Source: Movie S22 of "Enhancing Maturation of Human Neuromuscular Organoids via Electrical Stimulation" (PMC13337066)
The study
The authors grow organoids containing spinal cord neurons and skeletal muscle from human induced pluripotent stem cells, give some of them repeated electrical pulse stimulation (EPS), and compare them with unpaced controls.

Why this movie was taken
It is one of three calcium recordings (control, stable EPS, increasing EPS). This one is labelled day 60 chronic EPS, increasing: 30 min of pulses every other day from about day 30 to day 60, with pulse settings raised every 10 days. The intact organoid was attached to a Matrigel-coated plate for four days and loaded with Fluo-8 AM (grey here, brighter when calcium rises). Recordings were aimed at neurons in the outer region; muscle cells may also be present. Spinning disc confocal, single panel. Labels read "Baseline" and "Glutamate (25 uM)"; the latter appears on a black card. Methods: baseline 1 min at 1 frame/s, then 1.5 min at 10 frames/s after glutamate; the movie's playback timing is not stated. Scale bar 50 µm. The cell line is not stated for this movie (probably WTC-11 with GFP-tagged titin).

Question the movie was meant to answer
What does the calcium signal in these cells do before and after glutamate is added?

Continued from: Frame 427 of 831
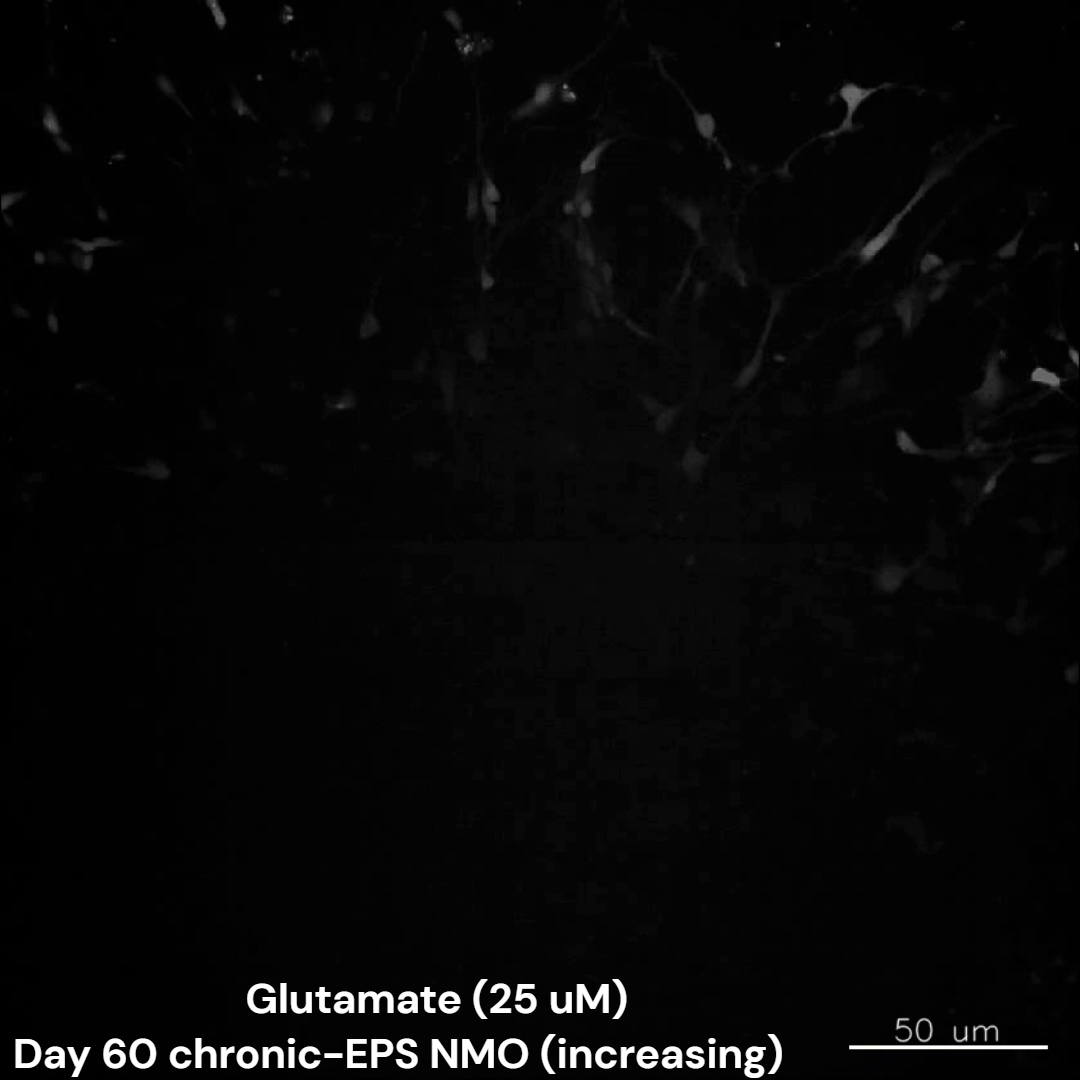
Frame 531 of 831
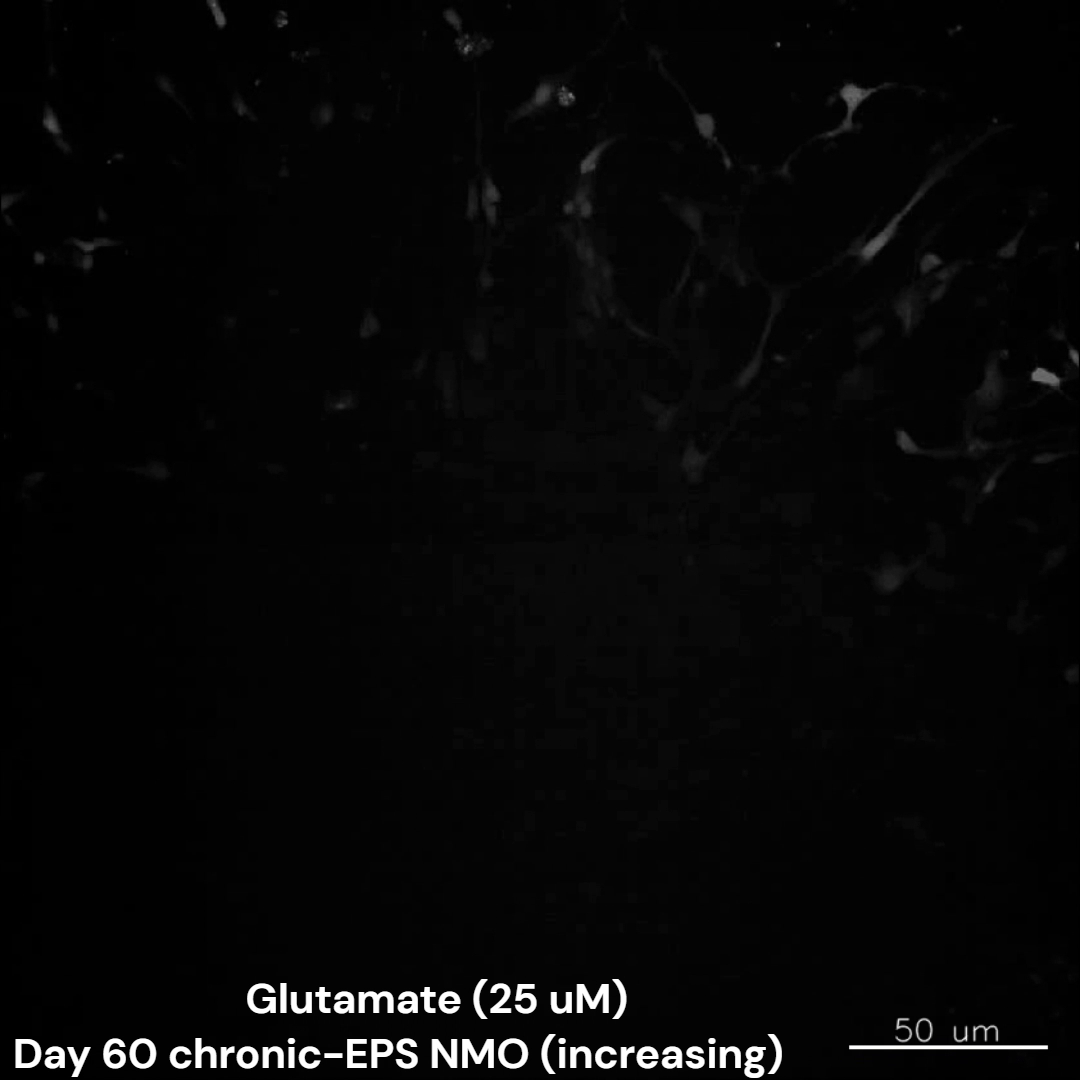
The cells finish settling from the glutamate response: most are now no brighter than before glutamate, and the compact cell on its thin process has fallen back through its starting level. The broad cells beside the curved group are also near baseline. The upper cell of the curved group is the clearest exception, still raised by roughly a quarter, while one of the two abutting elongated cells plateaus after its second rise.

A typical cell sits about 15% below its resting signal. It is unlikely that so many cells have driven calcium below rest; bleaching or dye loss probably contributes, since cell-free areas and debris dim as well. The large fall in the compact cell still points to calcium clearance, because it far exceeds this shared loss.

The deeper cell at the free edge, which had just pulsed, fades until it is barely visible, while its outer neighbour changes little. This looks like the end of that cell's own rise, although its low floor may include bleaching or a slight focus change. No new discrete transient or wave appears, so glutamate still has not visibly triggered coordinated firing here, although such slow signals could hide small, fast events.

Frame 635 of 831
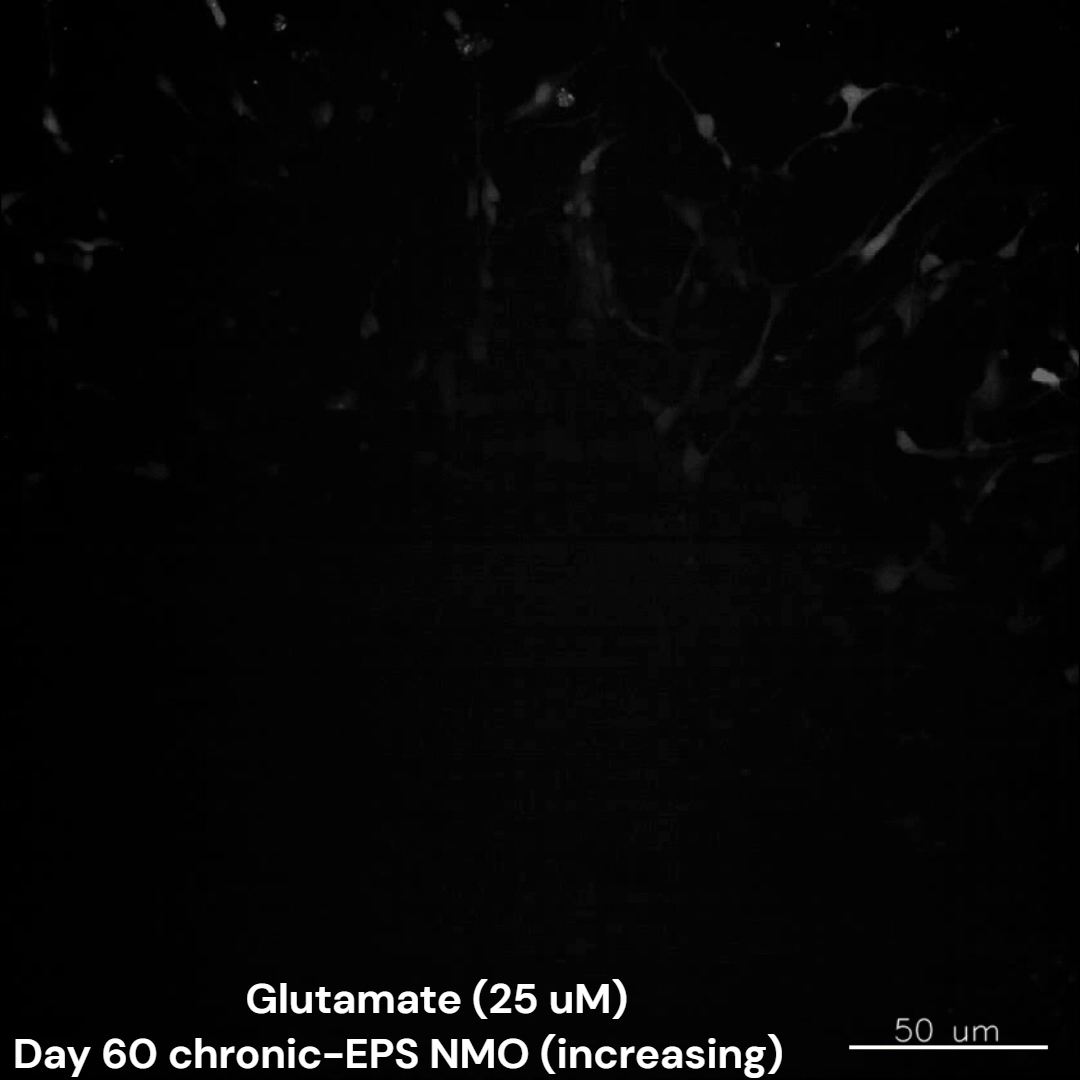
The deeper compact cell at the free edge raises its calcium again, now while the main glutamate response has faded. It was barely visible at the previous note; its Fluo-8 signal returns from about frame 560, peaks near frame 610 and has begun to slip back. The rise is weaker than the one this cell made near frame 365, and its outer neighbour changes little. That difference argues against a shared gain change, although a small local focus shift could contribute.

The return makes dye leak or bleaching a poor explanation for all of this cell's earlier fade. Because it pulsed repeatedly at baseline and has risen before in this segment, this is probably continuing spontaneous activity, driven by calcium entry or store release. Glutamate still in the bath could modify its timing, but the movie cannot show that.

Elsewhere, the spindle-shaped, branched and curved-group cells keep dimming gradually, and nearly all cells are now below their pre-glutamate signal. Such a shared loss probably reflects bleaching or dye loss as well as calcium clearance. No neighbour clearly follows the edge cell's rise, so activity remains local, with no sign of synchrony.

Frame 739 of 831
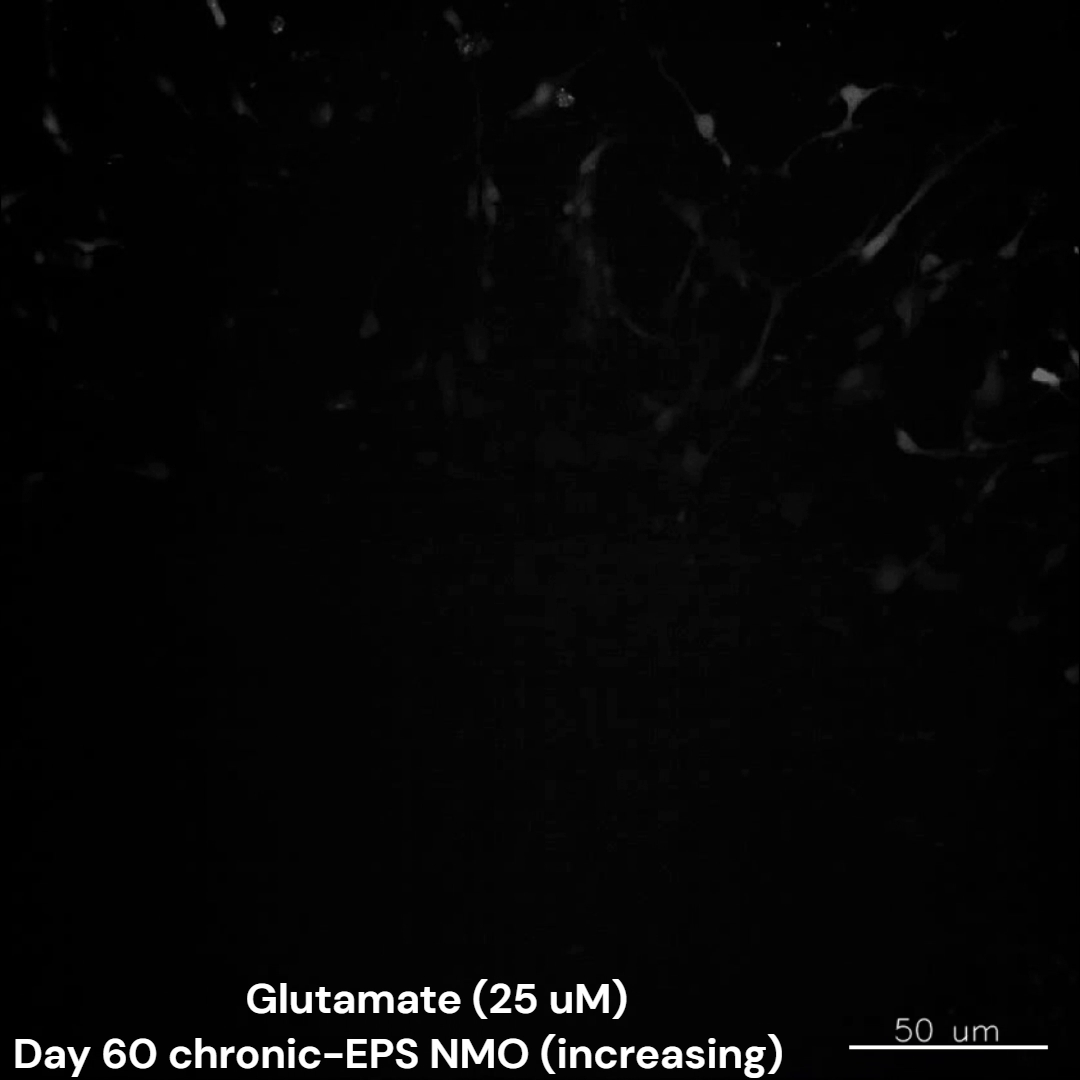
A few cells raise their calcium again while the rest of the outgrowth drifts slowly dimmer. The blurred, broad cell that flashed at baseline brightens from about frame 690 and by frame 739 has gained well over half its Fluo-8 signal. A compact, tailed cell in the same region brightens modestly near frame 700 and is still raised, and the round body on a thin process in the upper outgrowth shows a smaller rise. Nearby spindle-shaped and branched cells dim instead, so a shared gain or illumination change cannot explain this, though a local focus shift could add to the blurred cell's rise.

These are probably separate spontaneous events or delayed effects of glutamate. Their starts are close in time, but gradual and unequal, so they do not establish that one cell drives another.

At the free edge, the deeper cell keeps a low, fluctuating signal and its outer neighbour dims after about frame 700. A tiny spot just beyond the outer cell, faintly present since baseline, brightens strongly near frame 660 and then weakens. It had also flickered at baseline, so a swelling on a thin process with a local calcium rise is plausible, but debris moving through focus remains possible. Nothing visibly spreads between cells.

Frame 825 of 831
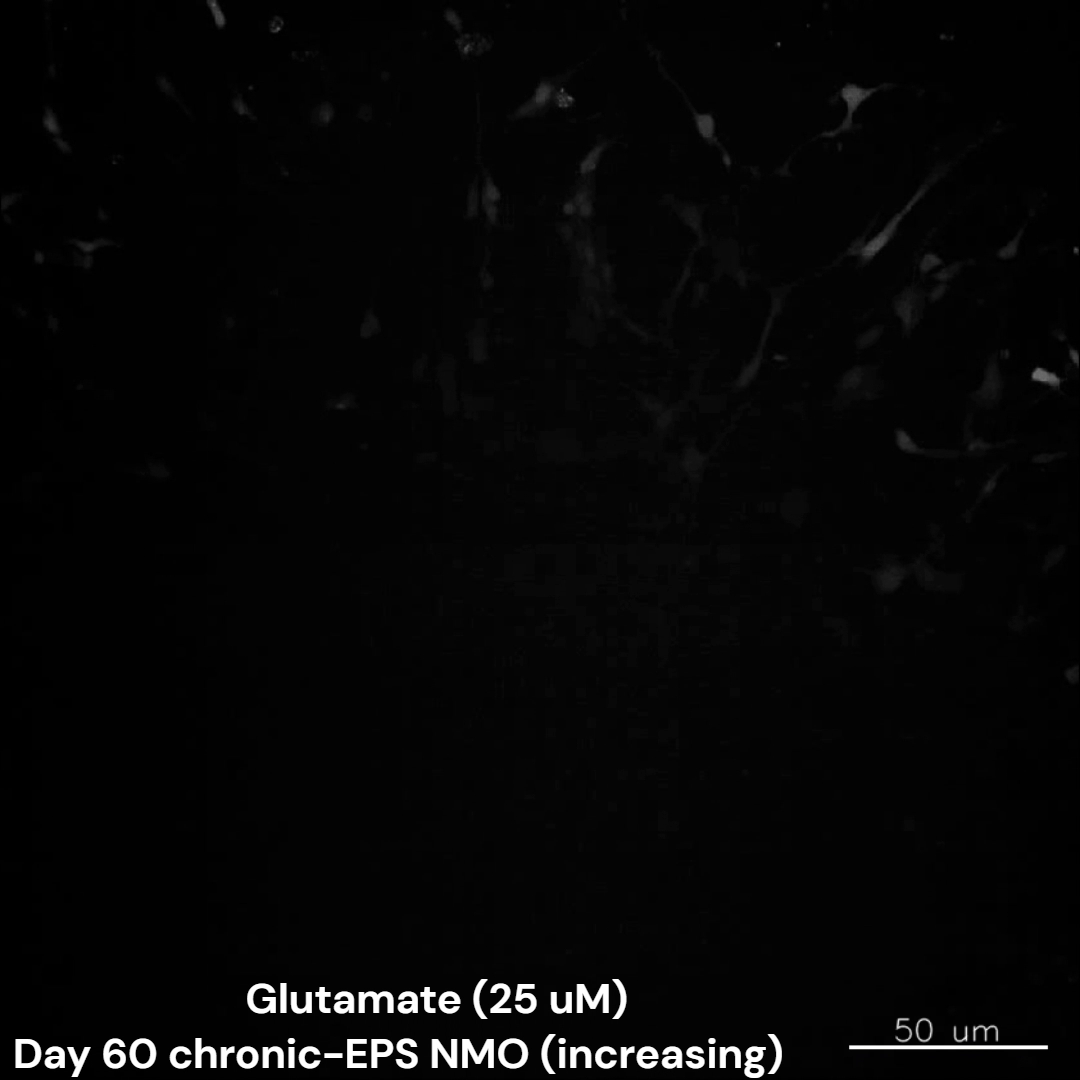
The outgrowth ends the recording mostly quiet, with a few cells completing late rises. The deeper compact cell at the free edge brightens slightly to a broad maximum near frames 750 to 770 and then fades. Its outer neighbour changes little apart from slow dimming, so the pair still shows no convincing coupling. The tailed compact cell loses its late rise, the upper round body falls back too, and the blurred, broad cell stays raised for most of the interval before slipping near the end. Recovery in these cells indicates that calcium clearance still works late in the recording.

The spindle-shaped, branched and curved-group cells decline only slightly, as expected if calcium entry and removal are almost balanced while the dye slowly bleaches. The typical cell is now about a third dimmer than before glutamate, and cell-free areas have lost a similar fraction, so this level says little about resting calcium. The tiny spot beyond the pair fades back to its faint baseline signal, leaving its identity unresolved.

Overall, this movie shows recurrent spontaneous activity in a minority of cells, then a broad rise and decay in most cells after glutamate, without detectable synchronous firing. Alone, it cannot show what pacing changed.

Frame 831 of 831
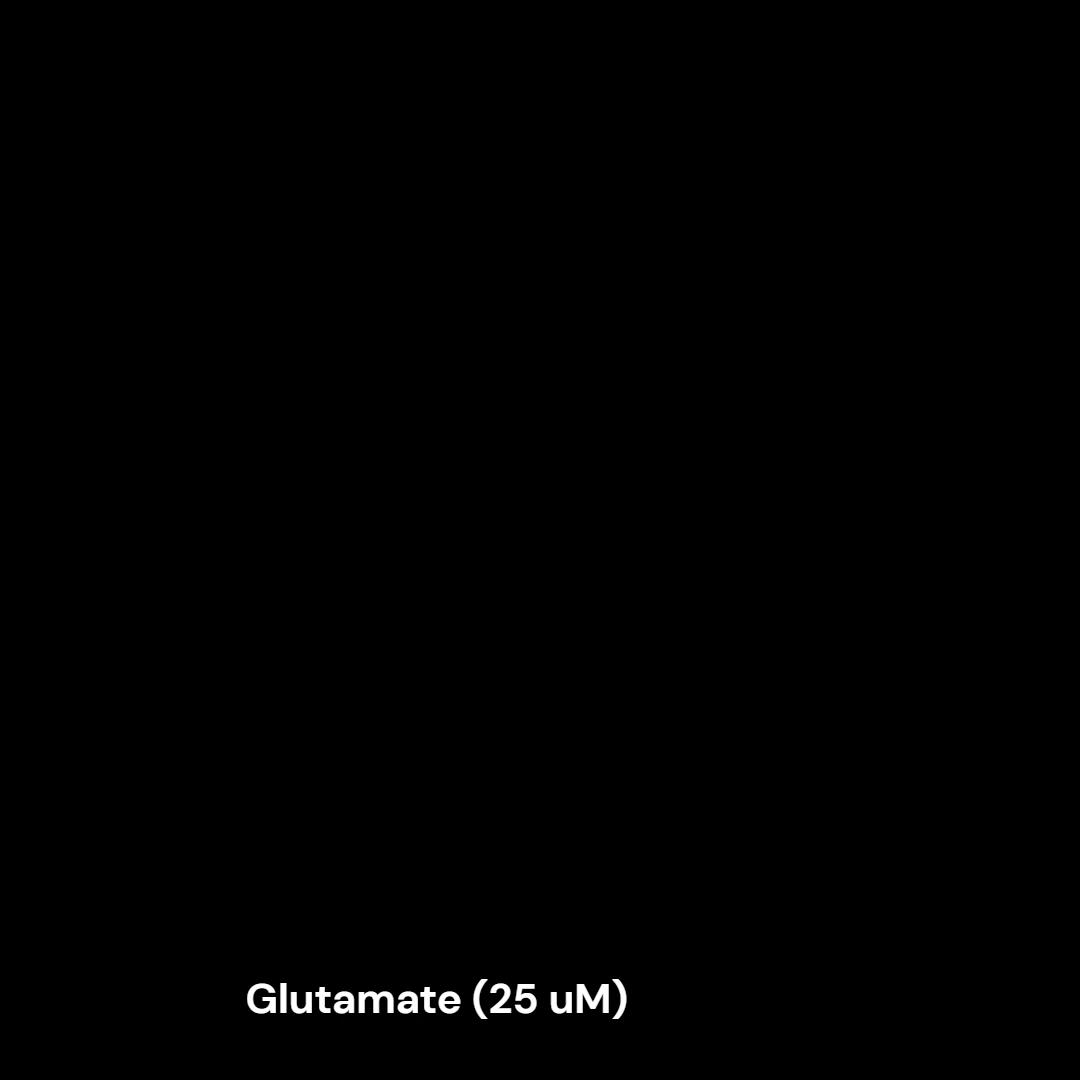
The cells show no further calcium change before the recording ends. In the last images the former responders, the branched and spindle-shaped cells, and the pair at the free edge all hold their Fluo-8 signal, so entry and removal are probably near balance. The black closing card carries no cell signal, so its darkness should not be read as calcium loss or cell death.

Nearly all responders end below their pre-glutamate brightness, so the visible rise has been reversed. Complete recovery of calcium is still not proven, because the whole field dimmed and a single-wavelength dye such as Fluo-8 cannot separate bleaching from a lower calcium level. A small remaining elevation, with glutamate presumably still in the bath, could be hidden.

The link to glutamate rests on timing alone: no vehicle addition or receptor blocker is shown, so mechanical disturbance from adding liquid could have contributed. In mouse spinal cord slices, AMPA-receptor blockers greatly reduced the calcium response to glutamate (PMC3490774). Blocking AMPA/kainate and NMDA receptors would test direct receptor entry here, while tetrodotoxin would show how much depends on action potentials.

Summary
In this outgrowth from a human neuromuscular organoid, neurons and possibly glia or muscle keep cytosolic calcium low by pumping it out and into stores. Firing or receptor activation raises it, and Fluo-8 reports the change. Before glutamate (frames 1–113), most cells were quiet, but at least five produced separate transient rises, several of them doubling in brightness. Loose debris shifted abruptly by frame 115, probably marking the addition or a break in filming, and the label changed at frame 117. Most cells then brightened together: the median cell was about 40% above baseline by frame 221, and one compact cell rose about fourfold. The response crested around frames 235–260 and decayed unevenly; the typical cell was back at its starting brightness by about frame 427. Individual cells still rose on their own, including the deeper free-edge cell (near frames 365 and 610) and a broad, blurred cell (near frame 740). By frame 825 nearly all cells were dimmer than before glutamate, but cell-free areas had dimmed about as much, which points to bleaching or dye loss. Frame 831 is a blank card. Playback timing is not stated; if the stated durations fill both segments, a frame after glutamate covers about a quarter of the time of a baseline frame.

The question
Before glutamate, a minority of cells produced recurrent, brief calcium rises without convincing synchrony. After glutamate, most cells showed a broad, sustained rise, then a decay at different rates, with a few later local rises. I detected no synchronous flashes or spreading wave. The movie answers the question partly. It shows the sequence, but no vehicle or blocker is shown, so glutamate as the cause is inferred from timing. The unpaced control and stable-EPS movies show the same general rise and decay, so that shape is not specific to increasing EPS. One movie per condition cannot show what pacing changed.

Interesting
First, cells active at baseline behaved differently after glutamate. The outer free-edge cell did not join the rise, the deeper one kept pulsing, and a large-bodied cell exchanged brief flashes for one broad rise. They may differ in receptors, inhibition or cell type. Confidence is high for the differences and low for the cause. Test by local glutamate puffs, with and without inhibitory blockers, then staining the same cells for neuronal, glial and muscle markers.

Second, responders rose smoothly and decayed at different rates, without distinct spikes. This could reflect lasting receptor entry, store release or differing calcium clearance. In mouse spinal cord slices, glutamate-evoked firing lasted about a second while calcium stayed raised for tens of seconds (PMC3490774), so brief firing could be hidden. Confidence is high for the broad rise and moderate for cell-specific decay. Test with AMPA/kainate, NMDA and metabotropic blockers, store depletion, tetrodotoxin with electrical recording, and a ratiometric dye.

Third, two abutting elongated cells went in opposite directions: one rose before the label change, fell as its partner peaked, then rose again as its partner faded. They could have independent calcium control, or one could influence the other; focus may contribute. Confidence is moderate for the pattern and low for interaction. Test with volumetric imaging, a vehicle control and stimulation of one cell of the pair.

